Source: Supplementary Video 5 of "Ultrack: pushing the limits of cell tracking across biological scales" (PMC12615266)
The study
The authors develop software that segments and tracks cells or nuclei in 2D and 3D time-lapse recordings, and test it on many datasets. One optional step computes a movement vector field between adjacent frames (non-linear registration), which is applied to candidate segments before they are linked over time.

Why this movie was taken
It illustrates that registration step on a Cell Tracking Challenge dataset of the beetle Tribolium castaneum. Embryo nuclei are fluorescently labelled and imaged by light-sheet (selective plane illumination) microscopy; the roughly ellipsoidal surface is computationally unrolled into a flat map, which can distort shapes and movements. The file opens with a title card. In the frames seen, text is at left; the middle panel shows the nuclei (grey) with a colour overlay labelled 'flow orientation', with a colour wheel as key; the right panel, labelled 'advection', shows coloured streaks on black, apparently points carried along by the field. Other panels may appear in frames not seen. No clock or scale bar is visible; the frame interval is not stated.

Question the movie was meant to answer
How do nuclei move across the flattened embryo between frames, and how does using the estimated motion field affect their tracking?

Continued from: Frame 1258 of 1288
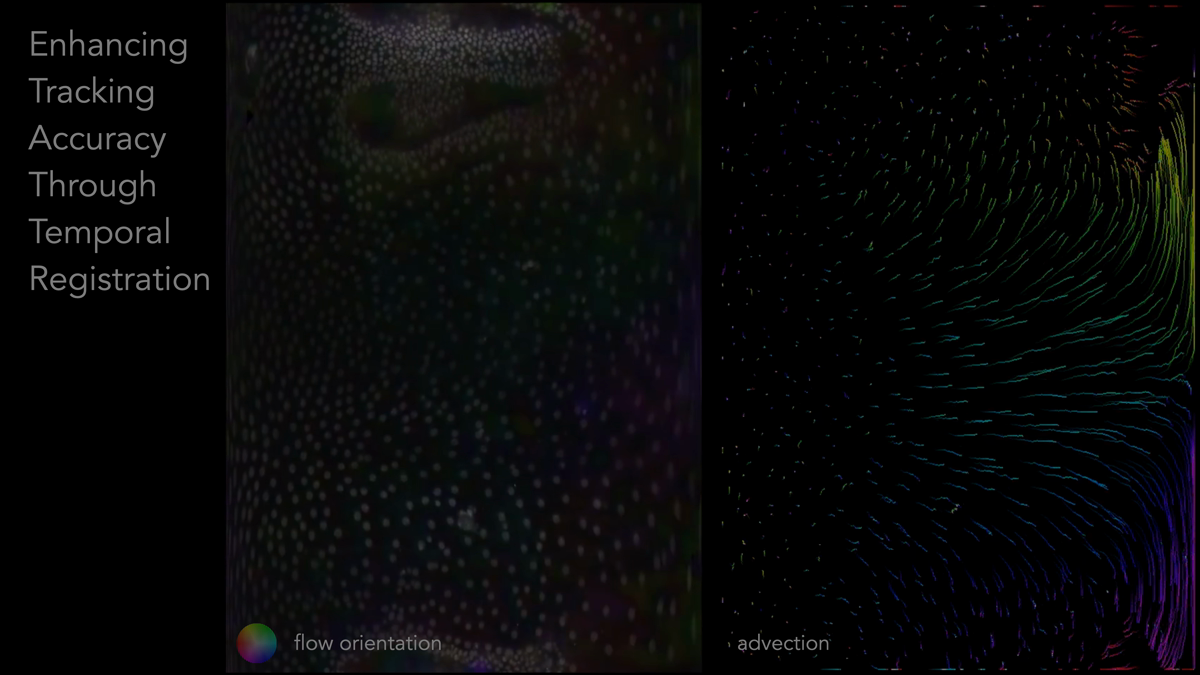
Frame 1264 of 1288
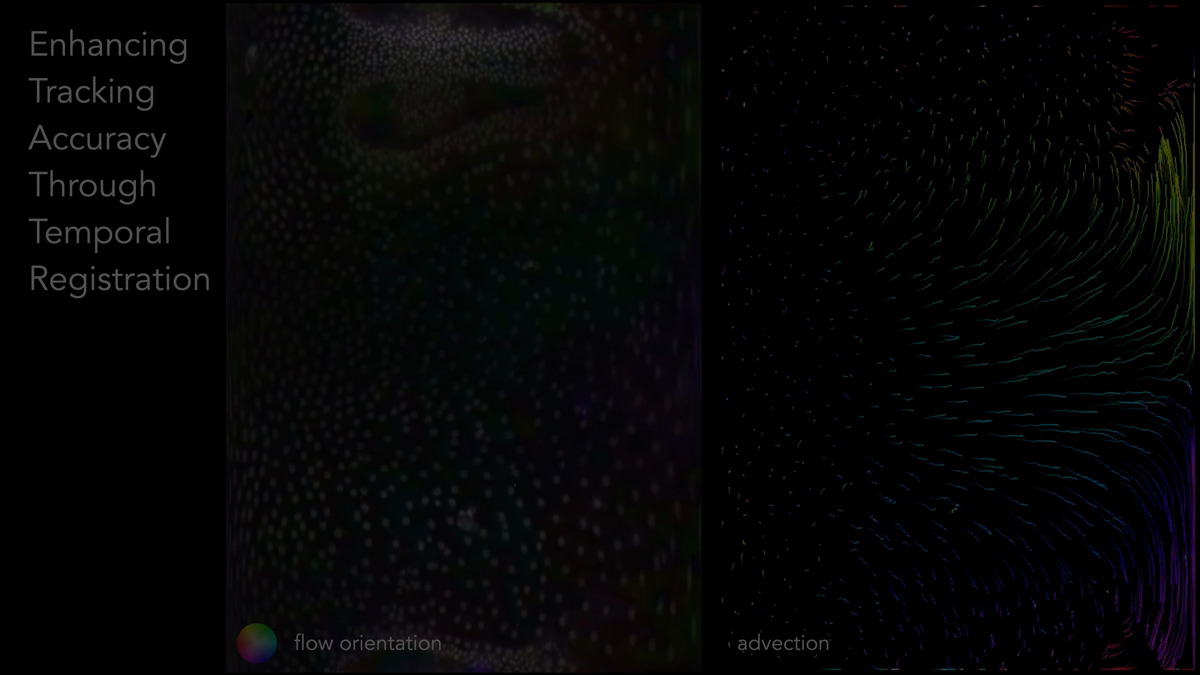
The embryo shows no new development: the nuclei keep their places and neighbours, the dark pit and curved rim keep their outlines, and the poleward, diverging trails keep their paths while the text dims with them. This still looks like the last time point held during the fade, so it says nothing about whether the serosa-like sheet has stopped sliding or the fold-like rim has finished closing.

The faintest nuclei, in the pit and beside the fast pole, are becoming hardest to see simply because their signal was already weak; this is not cell loss or further sinking. The short, faint trails also become harder to see without any tissue movement. This loss differs from the trail shortening seen earlier, which began before the fade and did follow the slowing of the nuclei.

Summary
The *Tribolium* embryo is a continuous cell sheet in which attached neighbours move together. Times are frame numbers because no clock is shown (about five frames per time point), and tissue identities are inferred. Through frame 184 the first time point is held, beside trails that belong to the end of the recording; the tracers restart by 184. Until 328 motion is weak, while scattered cells in the crowded, probable germ rudiment divide. Between 328 and 589 poleward flow recruits tissue progressively farther upstream and diverges to both sides near the fast, probably posterior, pole. It then glides at a fairly steady pace until about 900. Just inside the pole, nuclear spacing doubles by 901 with no visible division wave, consistent with serosa sliding and stretching, which in other work spreads without cell division (PMC6794076, PMC7645651).

Between about 920 and 1000 the sheet bursts to more than twice its earlier speed, peaks near 967, and then slows to about a tenth of that by 1126. From 715, and clearly by 901–1018, nuclei-poor patches indent the rudiment. Their lateral lobes advance faster than the middle, as expected of a horseshoe-shaped amniotic fold, although infolding remains possible. A curved rim then sharpens and, by 1246, encloses a dark pit. The final frames are a held, fading view.

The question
The movie answers the question partly. It shows clearly how the sheet moves: the slow-pole region changes little, while sparse tissue streams axially toward the fast pole and fans around it (328–1018). Nuclear displacements, changing spacing and a drifting bright speck support this independently of the estimated field, and the brightness of the motion code follows nuclear speed. Unrolling exaggerates motion at the rim. Trails hold a limited recent history and lag behind changes in flow, so they do not give frame-to-frame speed.

It does not show how registration affects tracking. No tracks, errors or with-and-without comparison appear. Coherent flow, above all the burst, suggests where motion-corrected linking could help; unstable codes in dim tissue and at the rim (946–964, 1102) suggest where it could mislead.

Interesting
First, the sparse sheet covers more area without a visible division wave (328–1018). Cell flattening is likely, but moderately certain because cells also flow in. Membrane labelling with lineage tracking, corrected for map distortion, would separate stretching, influx and division.

Second, the sheet's motion includes a burst (about 920–1000) rather than a uniform glide. Slow-pole nuclei do not quicken, so a change in sampling is unlikely; the burst itself is nearly certain, its cause a guess. The pull from the folding rudiment may have risen, or resistance at the pole fallen. Repeating the recording would show whether it is typical, and laser cuts before and during it would compare tension.

Third, the lateral lobes outpace the middle (937–1018), advancing fastest just after the sheet's peak speed and slowing with it, while nuclei beside them turn back from the pole and toward the rudiment. This suggests coupling between fold and sheet; I am fairly sure of the unequal advance, but not its cause. Depth-resolved imaging would distinguish covering from infolding. The bright cluster beside one flank is no guide to this: it stays fixed while nuclei glide past it, so it probably lies outside the sheet.

